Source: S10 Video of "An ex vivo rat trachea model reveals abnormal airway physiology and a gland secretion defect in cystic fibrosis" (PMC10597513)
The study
The authors cut open tracheae from wild-type and CFTR-/- Sprague-Dawley rats (6 months or older), pin them lumen-up on a gelatin sponge soaked in medium, and keep them in culture as an ex vivo model of airway and mucus physiology in cystic fibrosis.

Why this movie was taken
It belongs to a test of longer drug treatments. A wild-type explant was treated for 72 h with 20 µM CFTR inhibitor 172 (Inh-172), which blocks the CFTR anion channel; a companion movie shows a vehicle-treated trachea. Imaging is micro-optical coherence tomography (µOCT), which gives a label-free cross-section of the airway surface and the tissue beneath it. Grey level is reflected light, with no dye or fluorescent marker. Single panel, with no labels, clock or scale bar in the frames seen. The methods give acquisition at 40 frames per second; the movie's own timing is not stated.

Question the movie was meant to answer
What do the airway surface and the layers on it look like after this treatment, and what motion, if any, is there of cilia and of particles at the surface?

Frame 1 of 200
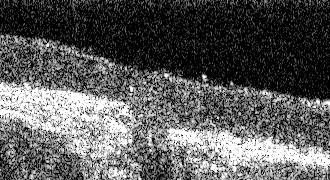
This is the wall of a rat trachea in cross-section, with the contrast coming from how strongly each tissue scatters light. In the healthy airway, ciliated cells beat within a thin periciliary liquid and carry the mucus above it, while secretory cells supply mucins. CFTR passes chloride and bicarbonate to the surface, which helps hydrate it and lets mucins unfold. Blocking the channel for 72 h asks whether its loss alone depletes that liquid, thickens mucus and slows transport, as reported in other CF airway models.

The dark lumen lies directly over a moderately scattering band, most likely the epithelium, which rests on a bright layer that is probably collagen-rich lamina propria. The epithelium looks continuous, so the explant has kept its lining here. The bright layer is interrupted where epithelium-like tissue dips through it, possibly a gland duct, though a local gap in the connective tissue would look similar. Bright specks dot the apical edge, and one stands just proud of it; these could be ciliary tips, mucus or shed debris. I cannot resolve a separate periciliary gap or a distinct mucus sheet, so any surface layer is thin, or scatters too little to stand out. One frame cannot show whether cilia beat.

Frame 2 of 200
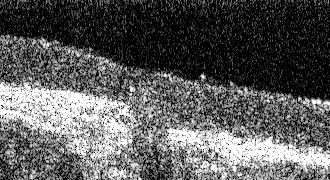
The wall itself holds still over this one frame step, while its apical edge may be moving slightly. The epithelium, the bright layer beneath it and the cut-off ends of that layer keep their positions, and a bright spot within the epithelium stays put, so the explant is not drifting or contracting noticeably.

Against that fixed reference, the particle standing just proud of the surface sits a little to one side, by less than its own width, and a nearby apical speck has dimmed. Beating cilia could produce both, by nudging the particle and moving their scattering tips in and out of phase or plane. Speckle noise could also do so, because the grain within the epithelium changes just as freely. One small step cannot separate a back-and-forth push from net mucociliary transport, and it says nothing yet about whether CFTR block has slowed either. The particle's next positions will be the useful test.

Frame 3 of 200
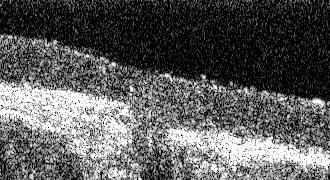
The particle at the airway surface is not being visibly carried along: it stays at the same spot just above the epithelium and only dims slightly, so its small earlier shift has not continued. It could be tethered in mucus or held on the ciliary tips, but slow transport is still possible. If these are consecutive 40 Hz frames, healthy rates of roughly a few millimetres per minute would move it only a micrometre or so per frame.

The far downslope apical edge gives the first sign of active movement. Its outermost patch loses about half its scattering in this one step, while the patch beside it brightens and broadens. That loss is larger than nearly all the frame-to-frame speckle change in areas of the same size within the epithelium, so noise is a poor explanation. Cilia caught at different phases of their beat could do this, since a beat of around 10 Hz would span several frames, but one change is not a rhythm. Near the particle, the smaller flickers are no greater than speckle. The epithelium and underlying bright layer stay fixed, and no separate mucus layer has appeared.

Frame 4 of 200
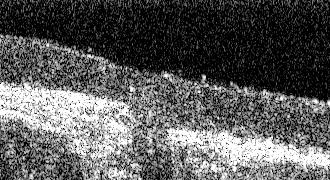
The far downslope apical surface keeps changing more than the tissue beneath it, which favours beating cilia without proving it. The broad, strongly scattering patch there loses much of its brightness in one step, just as the outermost patch beside it begins to recover, while a bright spot deeper in the epithelium stays in place and visible. The patch is several speckle grains wide, and both changes exceed nearly all of the epithelial flicker. Tufts of cilia changing their angle to the beam at different moments, or mucus moving through the imaging plane, could do it; a repeating cycle at these sites would favour cilia.

The particle above the surface brightens slightly at essentially the same spot. Its earlier dimming was therefore probably a change in scattering rather than departure, and it is still not visibly transported. Tethering remains possible, but the interval is too short to call transport stalled or to attribute that to CFTR block. The underlying layers do not move.

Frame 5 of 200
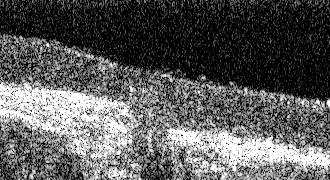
Material at the airway surface is still held in place rather than swept along: the raised particle dims at the same spot, and the next raised speck downslope also stays put. Two neighbours keeping their positions make local tethering, in mucus or on ciliary tips, a little more plausible, but healthy transport over so few frames would also be hard to see.

The particle has now gone dimmer, brighter, dimmer over three frames, the last step being the clearest. Cilia rocking it in and out of the imaging plane could do that. If these are consecutive 40 Hz frames, though, a two-frame cycle means about 20 Hz, faster than rat tracheal cilia usually beat, so speckle or undersampling is at least as likely.

At the far downslope edge, the outermost patch has recovered most of the scattering it lost at frame 3, while the broad patch next to it is still dim. One darkening and recovery over about four frames fits a single beat near 10 Hz, but a repeat is needed. The epithelium and underlying bright layer hold their positions, and no distinct mucus sheet appears. Nothing here yet separates an effect of CFTR block from normal behaviour.

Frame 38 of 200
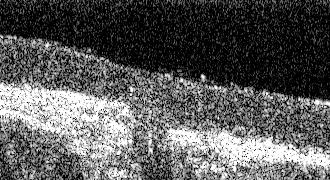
Cilia are beating on this surface, although material beside them is not cleared. The outermost downslope patch darkens and recovers every four to five frames, seven times in this interval: near 9 Hz if playback matches the 40 Hz acquisition. Neighbouring patches upslope of it pulse at their own rates, about 10 to 14 Hz, faster than the slow speckle change in the epithelium below. Separate rates side by side suggest that groups of ciliated cells beat independently.

The raised particle still sits at the same place after about 0.8 s, and so does the next raised speck. In the companion vehicle movie, fine material above the epithelium drifts far enough in this time to cover about two widths of the particle, so this one is probably held, in adherent mucus or as a cell fragment. One held particle does not show that CFTR block stopped transport.

Averaged over the interval, a faint, thin layer lies over the epithelium around the particle and in stretches upslope, about an eighth as deep as the epithelial band. It could be the ciliary zone, mucus or both.

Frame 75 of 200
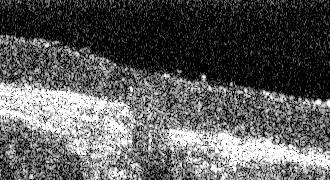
Cilia go on beating at several patches of this surface while the particle stays put. The outermost downslope edge darkens and recovers every four to five frames throughout this interval, close to 8.5 Hz if playback matches the 40 Hz acquisition, and the broad patch beside it pulses at about 11 Hz. The underlying bright layer stays still, so the tissue is not moving as a whole. These rates resemble the 10.6 Hz measured by the same kind of imaging in normal pig trachea (PMC3553101).

The small scatterers just upslope of the particle also brighten and fade at the same places, but without a steady cycle, so their weak return here is not good evidence of beating.

The particle has now held its site for about 1.9 s on that timing, strengthening the case for attachment. With cilia active nearby, CFTR block has not stopped beating here, and adhesion could explain the retention. Whether the block caused that adhesion is unknown. Epithelial thickness looks unchanged, and the thin, faint layer around the particle keeps its shape.

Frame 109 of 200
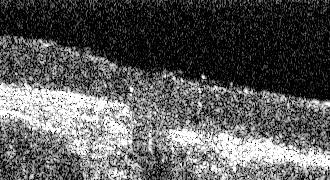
The airway surface still holds the particle after about 2.7 s in all, if playback matches the 40 Hz acquisition. It stays fixed to within about its own width, so firm attachment to adherent mucus or to a cell is now more likely than slow transport.

Beating continues at the far downslope edge: its outermost patch darkens seven times in this interval at the same four- to five-frame spacing, and a patch further upslope keeps a faster rhythm near 14 Hz. The dim scatterers just upslope of the particle are still present in the last five frames, with nothing to show that they have been cleared.

The gap in the bright layer now looks more like a gland duct. Above it, a narrow column of tissue reaching from the gap towards the airway surface changes its speckle almost completely between frames, while epithelium on either side keeps part of its pattern. Moving fluid, mucus or cilia inside a duct would do this, although these frames show no clear flow direction. A steep bright line in the gap persists, perhaps part of its wall.

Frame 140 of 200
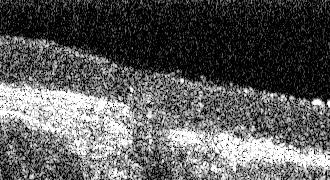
Cilia keep beating along the downslope surface, although the surface has not cleared its particle in about 3.5 s, if playback matches the 40 Hz acquisition. The outermost patch still pulses near 9 Hz, and others closer to the particle pulse at about 8, 10 and 14 Hz. Each stays close to its earlier rate, as expected of separate groups of ciliated cells rather than of a scan fault, which should impose one rhythm everywhere.

The small scatterers just upslope of the particle brighten at their usual sites, one standing above the epithelium and one at its edge. The particle dims, recovers and dims again over the last three frames, while both scatterers do roughly the opposite. Tethered material rocked by cilia could behave this way, but alternation this close to the frame rate could also come from the scan or speckle, so I would not give a beat frequency there.

The epithelium and bright layer below are unchanged, and only a thin, faint surface layer is seen. With cilia active, poor clearance here points to adhesion, though not necessarily caused by CFTR block.

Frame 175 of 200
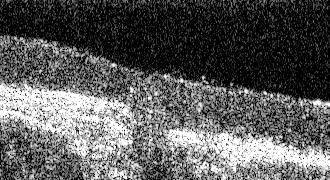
The surface remains in the same state: cilia beat in patches, material stays attached between them, and no net transport is seen. The particle is still at its original site after about 4.4 s, if playback matches the 40 Hz acquisition. In the companion vehicle movie, drifting material would cover about one thickness of this epithelium in that time. The edge scatterer just upslope also holds position. The bright site far downslope is not simply a retained deposit: its two neighbouring parts pulse near 9 and 12 Hz, as ciliary patches do.

The particle itself now brightens and dims rhythmically over the whole interval, about every two and a quarter frames. This differs from an exact alternate-frame scan effect, so ciliary rocking is the better explanation. The apparent rate near 17.7 Hz is too close to the sampling limit to be read as a beat frequency; a particle crossing the plane twice in each beat of about 11 Hz would look the same. Its opposition to the edge scatterer holds only over the last few frames.

The epithelium and bright layer are unchanged. Whether CFTR block caused the adhesion is not shown.

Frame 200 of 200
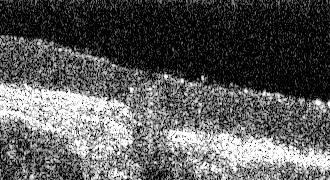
The airway surface ends the movie as it began, with beating cilia and attached material that they do not clear. The outermost downslope patch still darkens every four to five frames, near 9 Hz if playback matches the 40 Hz acquisition. The particle is within about its own width of its original site after nearly 5 s, and the two scatterers just upslope keep their spacing from it, so firm adhesion remains the best reading.

The particle keeps a fast rhythm near 17 Hz, probably from cilia rocking it, although a faster movement could be folded down to this apparent rate. The scatterers upslope follow it only loosely. A spot deep in the epithelium also flares and fades between the last two frames; that flicker must be scan or speckle, but it does not account for the steady pulsing at the downslope edge.

The epithelium and bright layer are unchanged, and only a thin, faint layer covers parts of the surface. CFTR block could have depleted the liquid and pressed mucus or debris onto the cells while cilia kept beating, but a cell fragment attached for other reasons would look similar.

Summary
CFTR supplies chloride and bicarbonate to the airway surface, hydrating the liquid in which cilia beat and carry mucus. In this explant, blocked for 72 h, cilia beat in many patches but clear no visible material in about 5 s, if playback matches the 40 Hz acquisition. The epithelium and the bright, probably collagen-rich layer beneath keep their form, and the raised particle stays within about its own width of one site (frames 1, 38, 140, 200).

The beating shows as narrow, steady rhythms along the apical edge. The outermost downslope patch pulses at 8.6 Hz from start to finish, and its neighbours each keep their own rate, about 8 to 14 Hz. Patches far upslope and one just downslope of the particle do so too. Weaker echoes of these rhythms appear in the epithelium beneath some patches, probably cast by the moving surface above. The particle's own rhythm, near 17.4 Hz, is probably ciliary rocking sampled close to its limit. Exact alternate-frame flicker just upslope of it also occurs in deep tissue and is more likely a scan effect.

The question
The movie shows a continuous epithelium, with beating cilia and no net movement of surface material. Averaging frames reveals a faint, thin layer over parts of the surface, about an eighth as deep as the epithelial band, and none elsewhere; liquid, mucus and cilia cannot be told apart within it. The vehicle-treated movie looks different. There, a smooth air-liquid interface lies over a resolved liquid layer, roughly one to two times as deep as this patchy film if the scales match, and fine material drifts along part of the surface. Over 200 frames that drift would cover about twelve widths of the held particle. Ciliary rates overlap, about 7 to 13 Hz with vehicle, so the block has probably not slowed these cilia. Thinner liquid and lost transport despite preserved beating would fit CFTR block; young CFTR-/- rats have shallower surface and periciliary liquid with normal beat frequency, but also normal transport (PMC3946746). The epithelial band here is about twice as deep as in the vehicle movie, so the sites may differ. With one explant each, replicates are needed.

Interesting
1. Beating and retention occur on the same surface. Neighbouring patches run at different rates, so poor coordination, adherent mucus or an attached cell fragment could uncouple them. Retention is clear for the particle, but its cause is uncertain. Adding tracer beads, then a mucus-reducing agent or rinse, with cilia and mucin staining, would distinguish these.

2. Deep in the downslope epithelium, a bright scatterer becomes prominent around frame 150 and persists for tens of frames, about a second. It could be organelle rearrangement, a cell shifting within the epithelium, or slow speckle change, which is common throughout this tissue. Confidence in a biological event is low. Longer volumetric µOCT, compared with fixed tissue, and labelled immune cells would test it.

3. The gap in the bright layer is probably a gland duct. A narrow column rising from it to the airway surface changes its speckle almost completely in every frame, while tissue on either side keeps much of its pattern, as moving fluid, mucus or ductal cilia would cause. A vessel is less likely, because the column reaches the surface. Rats have submucosal glands throughout the trachea (PMC3946746). No flow direction is resolved. Serial µOCT planes and matched mucin and epithelial staining would decide; if it is a duct, imaging its mouth could show whether CFTR block retains mucus there.

